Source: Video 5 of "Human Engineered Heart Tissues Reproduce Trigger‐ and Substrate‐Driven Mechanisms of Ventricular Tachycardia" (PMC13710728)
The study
The authors build millimetre-scale engineered heart tissues from human iPSC-derived cardiomyocytes and primary human ventricular fibroblasts (3:1) in collagen, held between two silicone pillars. They optically map voltage and calcium in control tissues, under a drug and low-K+/Mg2+ challenge, and after local freezing.

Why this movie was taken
It is the control (CTL) recording, without the challenge, for comparison with a challenged one. The tissue receives field electrical stimulation (1.0 or 1.5 Hz in this experiment; which rate here is not stated) at 37 °C, with blebbistatin to suppress contraction. Left: voltage (RH-237, top) and calcium (Rhod-2, bottom), each normalized 0-1, dark blue low to dark red high. Right: phase calculated from each signal, -π (dark blue) to π (dark red); these two ends are the same point in the cycle. The wide ends are the heads, the narrow middle the shaft. Recorded at 1000 fps; printed clock 15.373 to 18.997 s, about 8 ms per movie frame. Tissue about 4 mm long; no scale bar. Which iPSC line is not certain.

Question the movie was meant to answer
How do voltage, calcium and their phase change over space and time across a control tissue during field stimulation?

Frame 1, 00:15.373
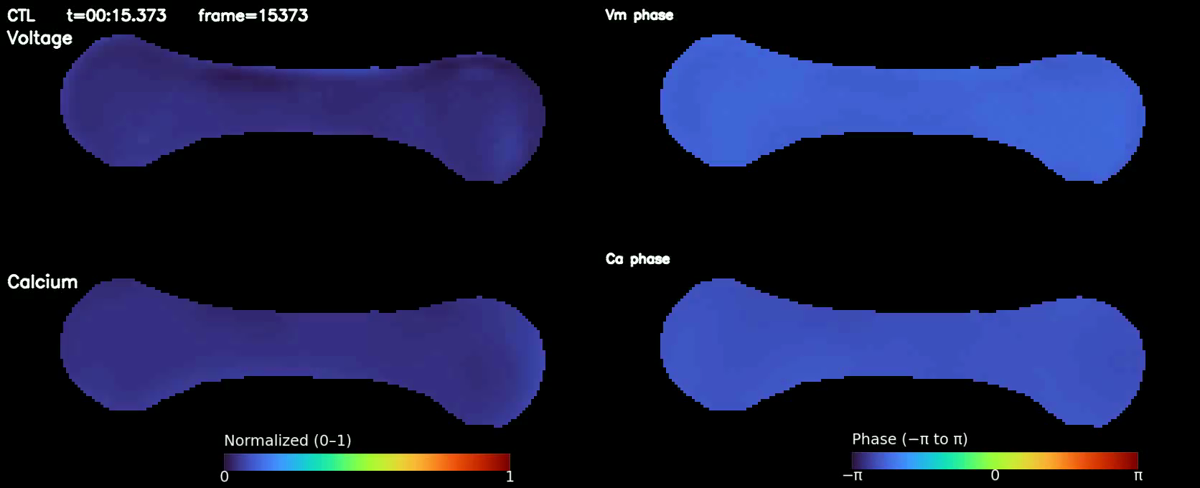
The tissue is at electrical rest, in diastole: voltage and calcium both sit near the bottom of their normalized ranges from head to head. It is a strip of human iPSC-derived cardiomyocytes mixed with ventricular fibroblasts in collagen, anchored by its heads around two pillars. The fibroblasts support and remodel the matrix, while gap junctions between myocytes let excitation spread.

In cardiomyocytes generally, a field pulse depolarizes the membrane, sodium channels drive the upstroke, and L-type calcium channels admit calcium that triggers further release from the sarcoplasmic reticulum. Potassium currents then repolarize the cell, while SERCA and the sodium-calcium exchanger clear calcium. Blebbistatin blocks myosin, so this coupling can be followed with little movement. The recording tests whether an unchallenged tissue does this in step along its whole length.

For now it is in step. Each phase map is nearly uniform across heads and shaft, so no wavefront, block or re-entrant circuit is present. Voltage phase lies slightly further from -π than calcium phase, which may reflect calcium's slower cycle, though one frame cannot establish a delay. The slightly raised signals near the outer edge of one head are too small to call activation. Because each signal is normalized, low values mean near baseline, not a measured resting potential or calcium concentration.

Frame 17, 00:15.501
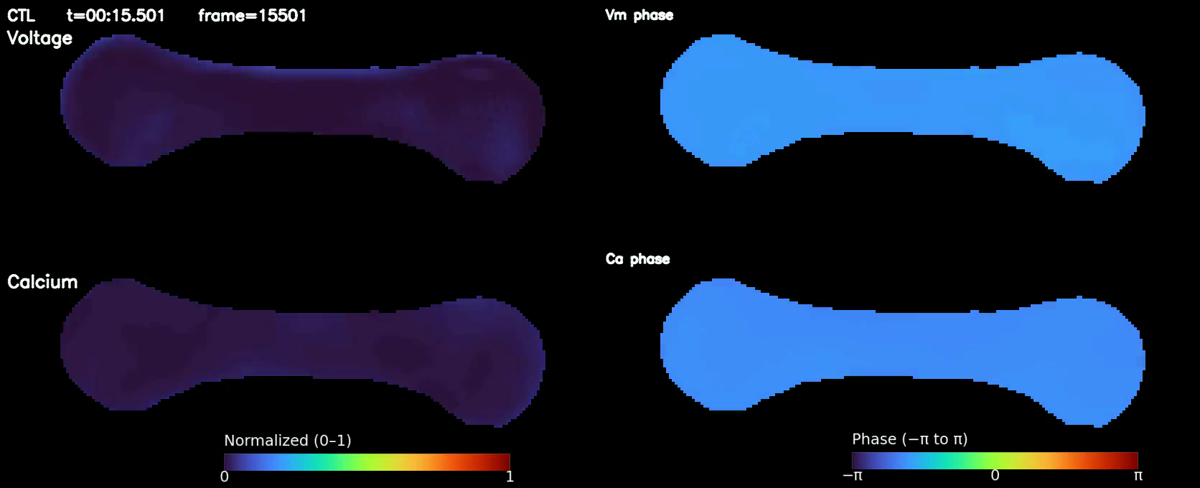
The tissue stays in diastole for these 128 ms: its myocytes remain excitable but unexcited, and neither head starts a beat. Faint patches of higher voltage come and go in the heads and shaft without spreading or drawing a calcium rise, so they are probably noise, not spontaneous foci.

Both signals then drop slightly to the bottom of their ranges across nearly the whole tissue within the last 24 ms. This is probably not a late burst of repolarization or calcium removal, since SERCA and exchanger activity would lower calcium more gradually. Filtering or normalization just ahead of a sharp upstroke could produce such a shared dip.

Both phase maps advance evenly from head to head, so the regions stay synchronized. Because phase is calculated from the waveform, it can advance while the membrane rests. Calcium phase trails voltage throughout, strengthening the earlier suggestion of a lag, though not measuring the delay between upstrokes.

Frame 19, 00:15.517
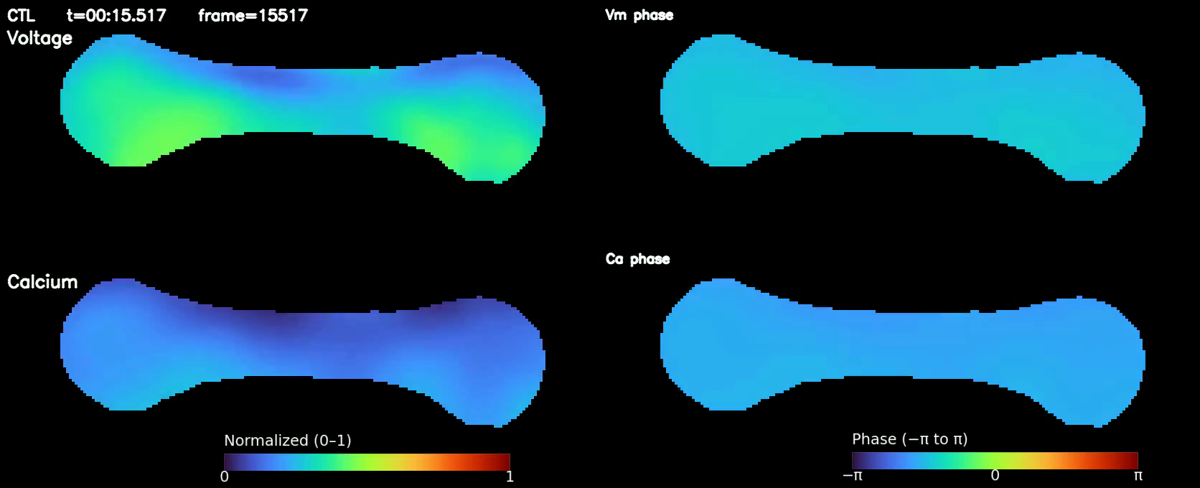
The myocytes are now firing: the upstroke begins in both heads within the same 8 ms, while the mid-shaft follows only slightly behind. Voltage climbs from baseline to about 0.4 of its range along one long side of the heads and their shoulders, while the latest parts of the opposite margin are near 0.15. From their levels, the two heads fire only about 1 ms apart. A wave starting in one head would need longer to reach the other: in a point-paced tissue from the same study, excitation took about 14 ms to run from end to end. The field pulse therefore probably excited several sites almost together, with gap junctions recruiting the later margin. Why that side leads is unclear; electrode geometry or uneven myocyte coupling are possibilities.

Calcium rises in a similar pattern but reaches only about 0.05-0.25, already above where voltage stood 8 ms earlier, so it trails by less than one frame. That order fits L-type calcium entry triggering sarcoplasmic release, although normalization and optical crosstalk limit any exact delay.

Both phase maps stay nearly uniform, with only a mild advance on the leading side, so this is slight activation dispersion, without block or re-entry. The upstroke arriving right after the shared dip supports a processing origin for that dip.

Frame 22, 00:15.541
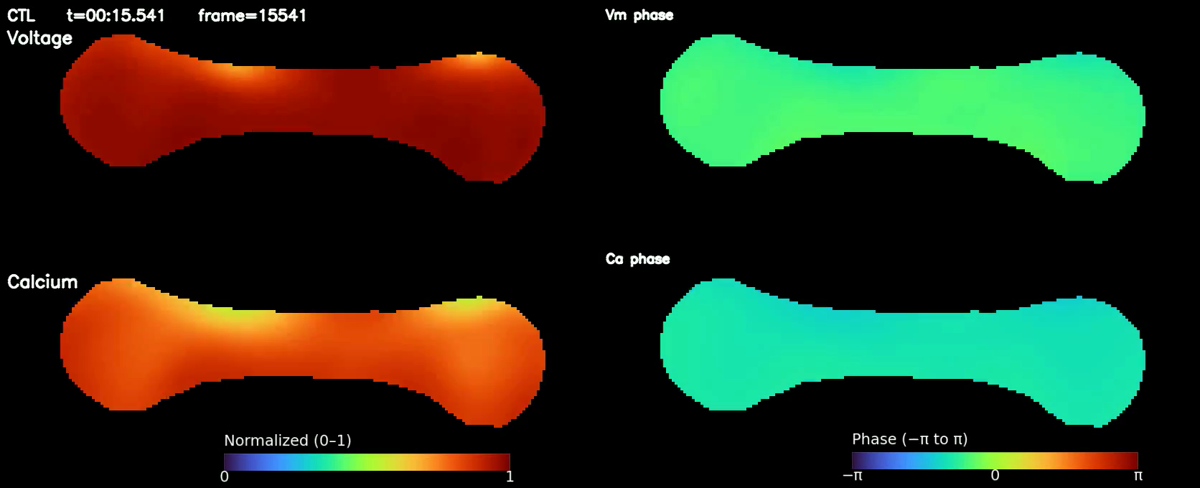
The myocytes complete most of their upstroke: voltage is near maximum across both heads and the shaft, and calcium has followed to about 0.8. Only two pockets on the late margin remain behind, one at a shoulder and one on the opposite head, with voltage near 0.7-0.8 and calcium near 0.6. The mid-shaft margin between them has caught up, so the lasting lag is local. These pockets pass half-rise roughly 11-14 ms after the leading sites but keep rising, so they are activated late, not blocked. If the shoulder was reached by conduction, excitation crossed about 0.6 mm at only about 5 cm/s, far slower than the roughly 30 cm/s along a point-paced tissue from the same study. Weaker side-to-side coupling, more fibroblasts or uneven field excitation could explain that.

Calcium repeats each voltage pattern about 6 ms later at half-rise, with the same pockets last, supporting local excitation-contraction coupling. Crosstalk could still contribute. The rise of over 24 ms is slow for a single-cell sodium upstroke; optical upstrokes in intact tissue are usually slurred by averaging over a volume of cells (PMC6798176), and smoothing may add to it.

Both phase maps advance together, with calcium still behind and only shallow delays at the pockets; no re-entry appears.

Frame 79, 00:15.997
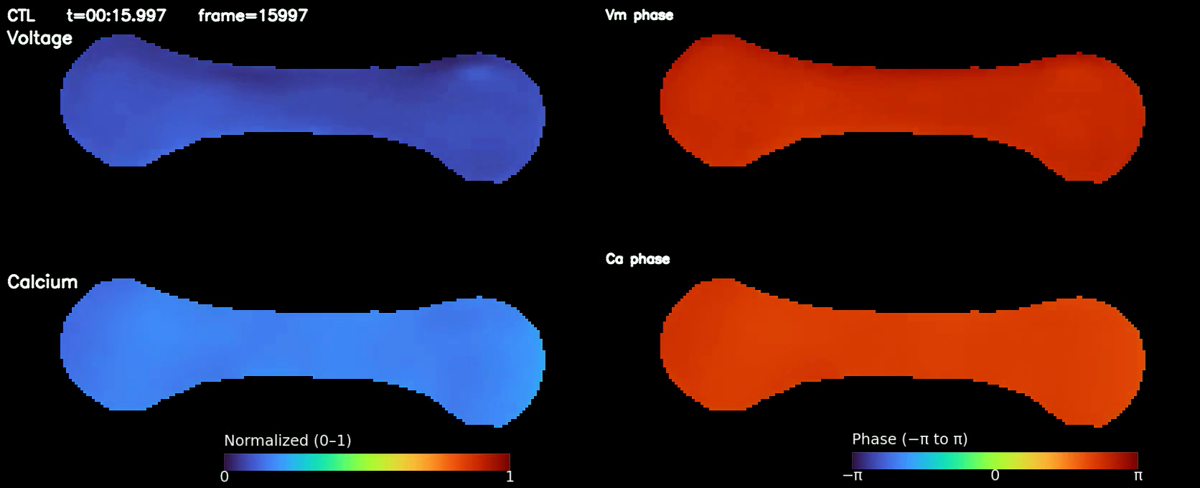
The myocytes repolarize and then clear their calcium, finishing one beat without a second depolarization. Voltage falls fastest early, to roughly 0.55-0.75 by 15.613 and 0.2-0.4 by 15.693, then tails slowly to about 0.1 or less. It shows no lasting plateau, whereas a point-paced tissue from the same study holds voltage near 0.7 for well over 100 ms; the reason is not visible here. Calcium is still about 0.9 at 15.613, about 0.45 at 15.773 and below 0.2 now. Voltage half-recovers about 115 ms after the upstroke and calcium after about 220 ms. Potassium currents probably drive the voltage fall, with SERCA and the sodium-calcium exchanger removing calcium more slowly.

Recovery is far less uniform than activation: regions reach 80% repolarization over about 100 ms, against 11 ms for the upstroke. The shaft, especially its late margin, repolarizes before the heads, and the head at one end is last to half-recover. The late-firing shoulder pocket also recovers early, so its action potential is probably shorter, but the late pocket on the opposite head does not share this. Cell mix, coupling or pillar-related strain could contribute. Calcium instead declines first at the outer end of one head and last at the other, so clearance does not simply copy repolarization.

Both phases advance smoothly, calcium still behind; no afterdepolarization or re-entry appears.

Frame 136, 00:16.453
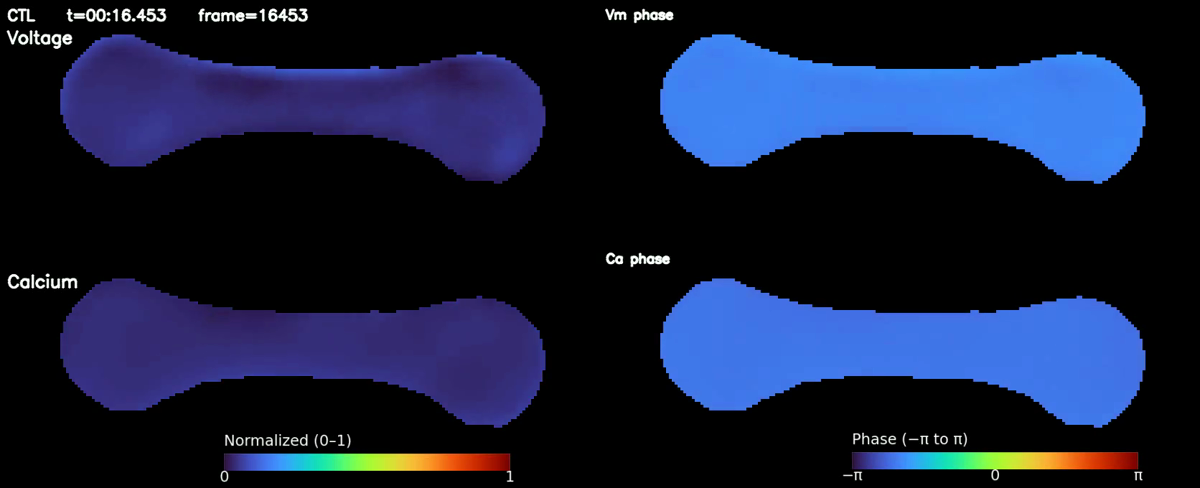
The myocytes spend these 456 ms finishing recovery and resting, with no spontaneous beat. Calcium falls smoothly from just under 0.2 to about 0.05, probably as SERCA and the sodium-calcium exchanger remove the remainder, while voltage drifts from about 0.1 toward baseline. Neither shows a secondary rise, so there is no sign of a delayed afterdepolarization or spreading spontaneous calcium release.

Both phases wrap from π to -π without activation. Voltage wraps first along the long margin where it was already lowest, and is essentially through by 16.221. Calcium is then only partly wrapped, led by the head end that declined first, and finishes by 16.301 with the opposite head last. Its ragged patches are cells straddling the wrap, not broken wavefronts. The regional order of recovery therefore persists, though both maps become nearly uniform.

No upstroke has followed in roughly 0.94 s since the last. Pacing at 1.5 Hz should have triggered one near 16.18, so 1.0 Hz is likelier, unless a stimulus failed to capture.

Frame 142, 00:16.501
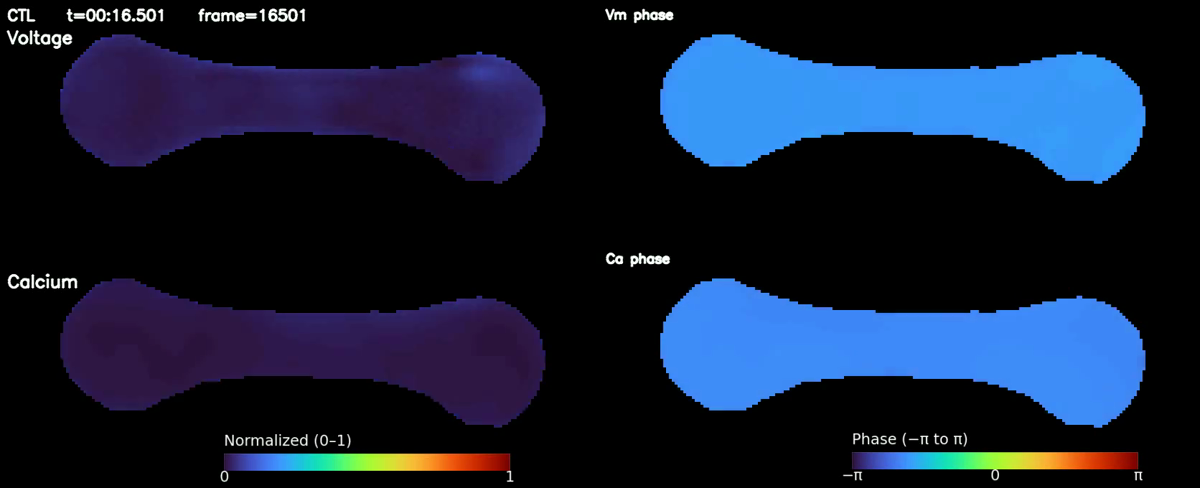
The myocytes remain in diastole and excitable, with no upstroke yet. Voltage and calcium hold near baseline until 16.485, then sink to the bottom of their ranges across most of the tissue by 16.501. Voltage drops mainly by 16.493, while calcium reaches its floor about 8 ms later.

This repeats the dip seen at 15.501, just before the last beat, one second earlier almost to the frame. Potassium currents, SERCA or the exchanger would hardly produce such an abrupt, shared fall after hundreds of milliseconds of slow decline. It is more probably filter undershoot ahead of a sharp upstroke, and calcium's later dip matches its later rise in the previous beat. The repeat strengthens the case for 1.0 Hz pacing and suggests the next paced beat is imminent.

A faint patch of higher voltage persists at one head's margin, too weak and local to call activation. Both phases advance evenly, calcium still behind, so the tissue approaches the next stimulus in step.

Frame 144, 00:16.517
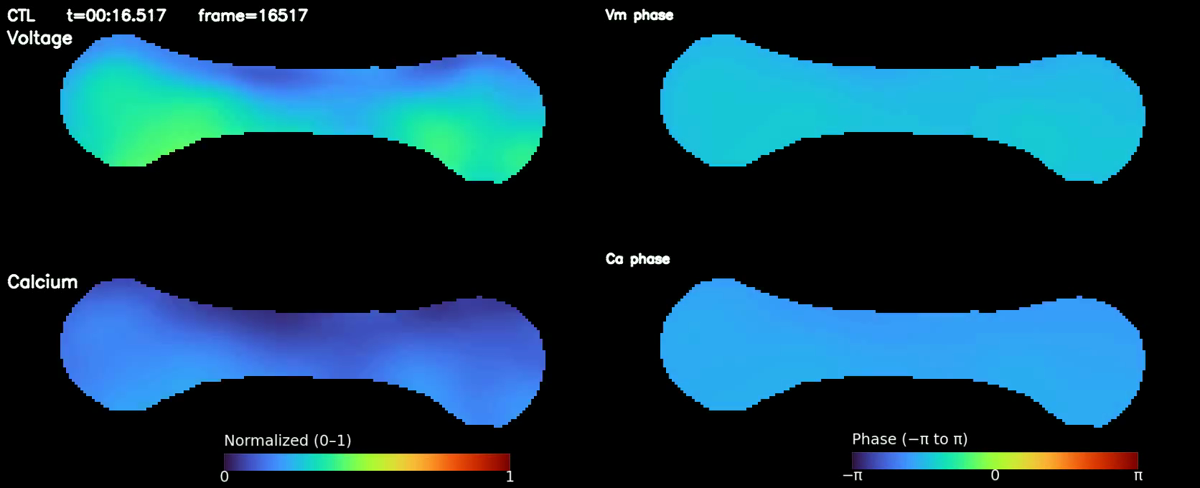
The myocytes fire their next beat, and the tissue again activates from both heads at once. Voltage rises along the same long side in each head by 16.509 and reaches about 0.35-0.4 there by 16.517, while the shoulder and opposite-head margin that fired late last time are still near 0.13. This matches the last upstroke at 15.517, almost exactly 1 s earlier, so 1.0 Hz pacing with capture is now well supported. iPSC-derived myocytes can also beat spontaneously, but a single pacemaker site would not be expected to start both heads together.

Because the early and late regions repeat, a fixed cause such as electrode geometry, coupling or cell mix is more likely than chance. The faint raised patch lies on the late margin and does not lead, so it was not an ectopic focus.

Calcium is only about 0.05-0.2, somewhat above voltage 8 ms earlier, so it again trails by a little less than one frame, consistent with triggered release, with crosstalk still possible. Both phases advance with shallow gradients, without block or re-entry.

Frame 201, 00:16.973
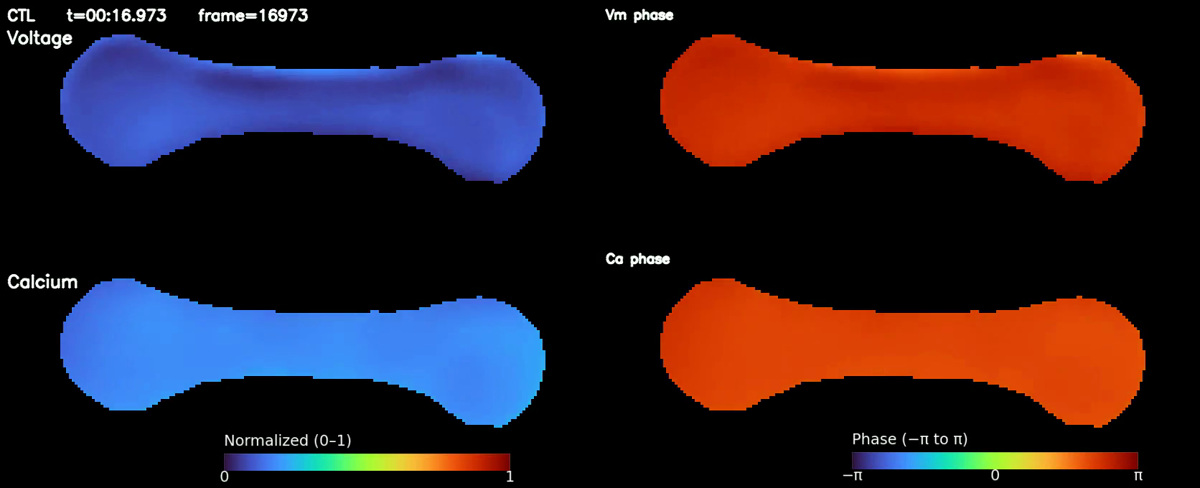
The myocytes complete a second beat that repeats the first, with voltage recovering ahead of calcium and no extra depolarization visible. Voltage is still 0.7-0.85 at 16.589, falls to about 0.25-0.5 by 16.669, and is near or below 0.1 now. Calcium is near maximum at 16.589, about 0.4-0.55 at 16.749, and 0.15-0.2 now, consistent with slower removal by SERCA and the exchanger.

The regional order also returns: the shaft's late margin repolarizes first and the same head is last to half-recover, while calcium again falls first at the opposite head's outer end. A lasting local difference in channels, calcium handling or cell mix probably explains this better than beat-to-beat variation. The close match gives no hint of alternans, although two beats are few.

A thin rim along the late margin keeps slightly higher voltage and delayed phase, without a calcium counterpart, so it is probably an edge effect rather than an afterdepolarization. Otherwise both phases advance smoothly, without re-entry.

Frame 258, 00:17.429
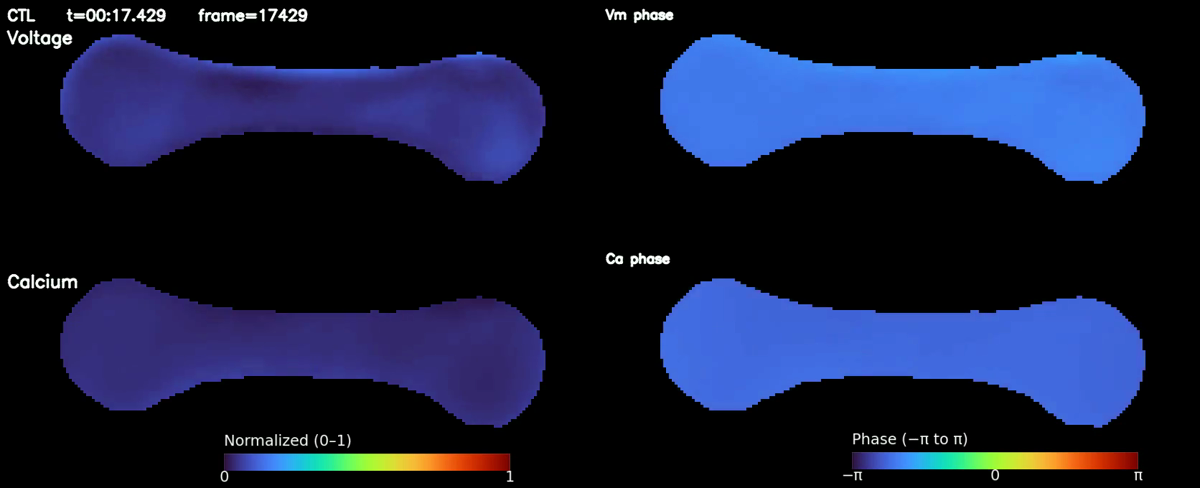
The myocytes finish recovering from the second beat and rest, with nothing firing between stimuli. Calcium drains smoothly from about 0.15-0.2 to below 0.05, probably through SERCA and the sodium-calcium exchanger, while voltage settles from about 0.1 toward baseline. Neither shows a secondary rise, so a second diastole passes without a visible delayed afterdepolarization or spontaneous calcium wave.

Voltage phase begins wrapping by 17.125, mainly in a patch where the shaft meets the slow-recovering head on the late side, and by 17.133 a strip follows along the shaft's late margin with a patch on the other head. By 17.197 only a strip on the leading side and one head's outer edge remain. Calcium is then just starting at the head end that clears first; both have wrapped by 17.277. The bulk of the wrap falls within about 20 ms of the previous cycle plus one second, supporting stable regional differences and 1.0 Hz pacing. The early wrap along the shaft margin fits its short action potential, though phase this late reflects the tail more than repolarization itself.

The rim along the late margin fades and returns without calcium, supporting an edge effect. Both maps end nearly uniform, without re-entry.

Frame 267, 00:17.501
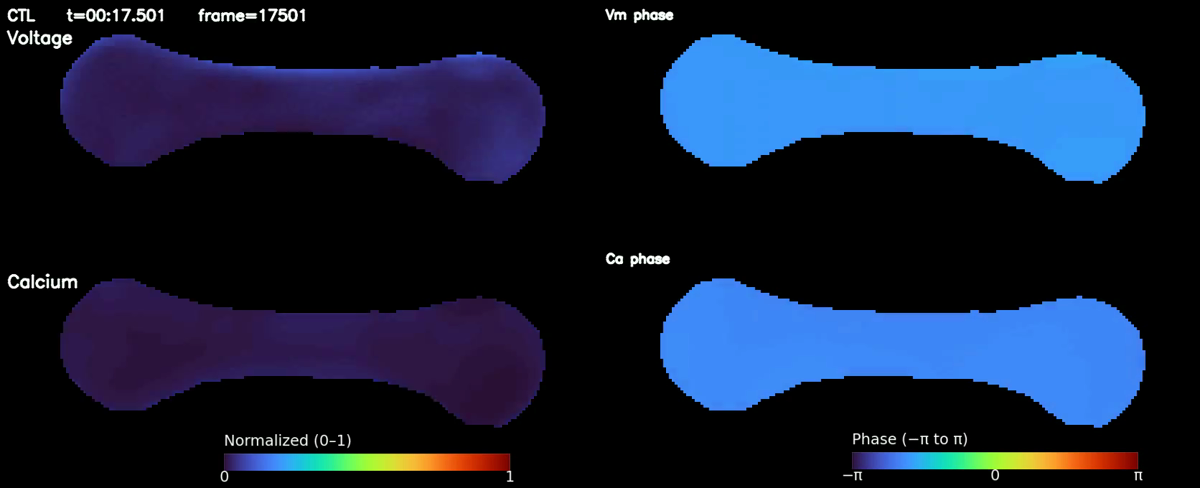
The myocytes reach the end of a third diastole still resting and excitable, with no beat started from head to head. Voltage stays within about 0.1 of baseline, and its faint swell up to 17.477 fades again. iPSC-derived myocytes can depolarize slowly between beats, but such a pacemaker drift should keep climbing toward threshold, so this is probably noise or filter ringing.

Between 17.485 and 17.501 both signals sink toward their floors, as they did at 15.501 and 16.501. This third dip at a one-second interval further supports 1.0 Hz pacing and a processing undershoot before the upstroke, rather than sudden potassium current or calcium removal. Calcium sinks deepest in the heads and less in mid-shaft, which would fit undershoot where activation comes first.

The late margin and one head's outer corner keep slightly higher voltage, but both are falling with the rest of the tissue, so they are a leftover of the diastolic swell rather than a focus. Both phases advance almost uniformly, calcium still behind, leaving the tissue synchronized for the next stimulus.

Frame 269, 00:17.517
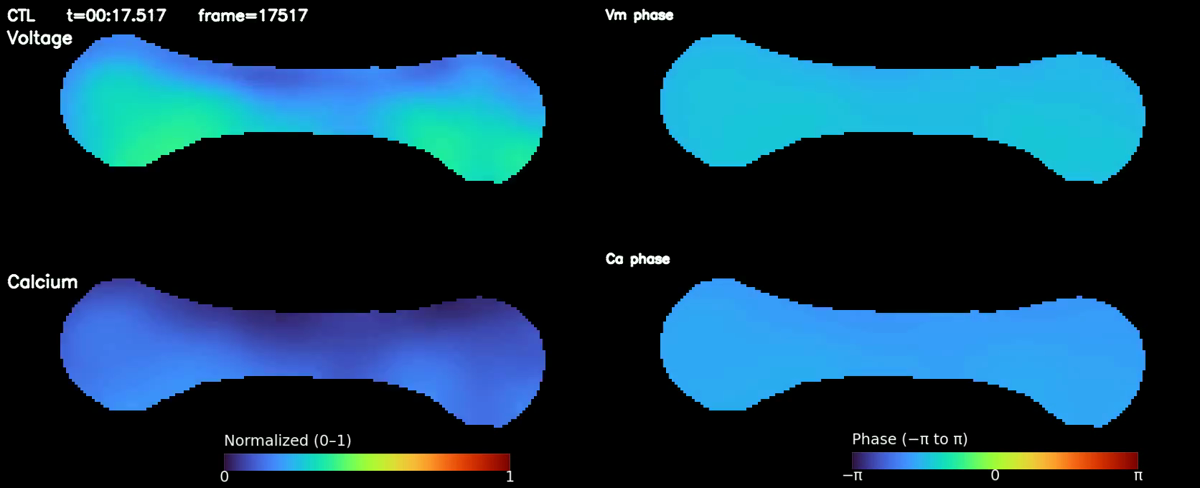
The myocytes fire a third beat, again one second after the last, with voltage rising in both heads by 17.509. By 17.517 it reaches about 0.3-0.37 on the leading side, while the late shoulder and the opposite head's late margin are only near 0.13-0.16. Three beats with the same timing and map make captured 1.0 Hz pacing the best explanation, and point to a lasting cause for the late regions, such as electrode geometry, coupling or cell mix.

Calcium is about 0.05-0.18, a little above voltage 8 ms earlier, as triggered release within less than one frame would give, with crosstalk still possible. It sits at its floor in the late regions after the heads have begun rising, so the dip arrives later where activation does, supporting filter undershoot.

The upstroke again starts where each head narrows into the shaft on the leading side. The spots that held slightly higher voltage at 17.501 do not lead it, so they were not its source. Both phase maps show only shallow gradients, without block or re-entry.

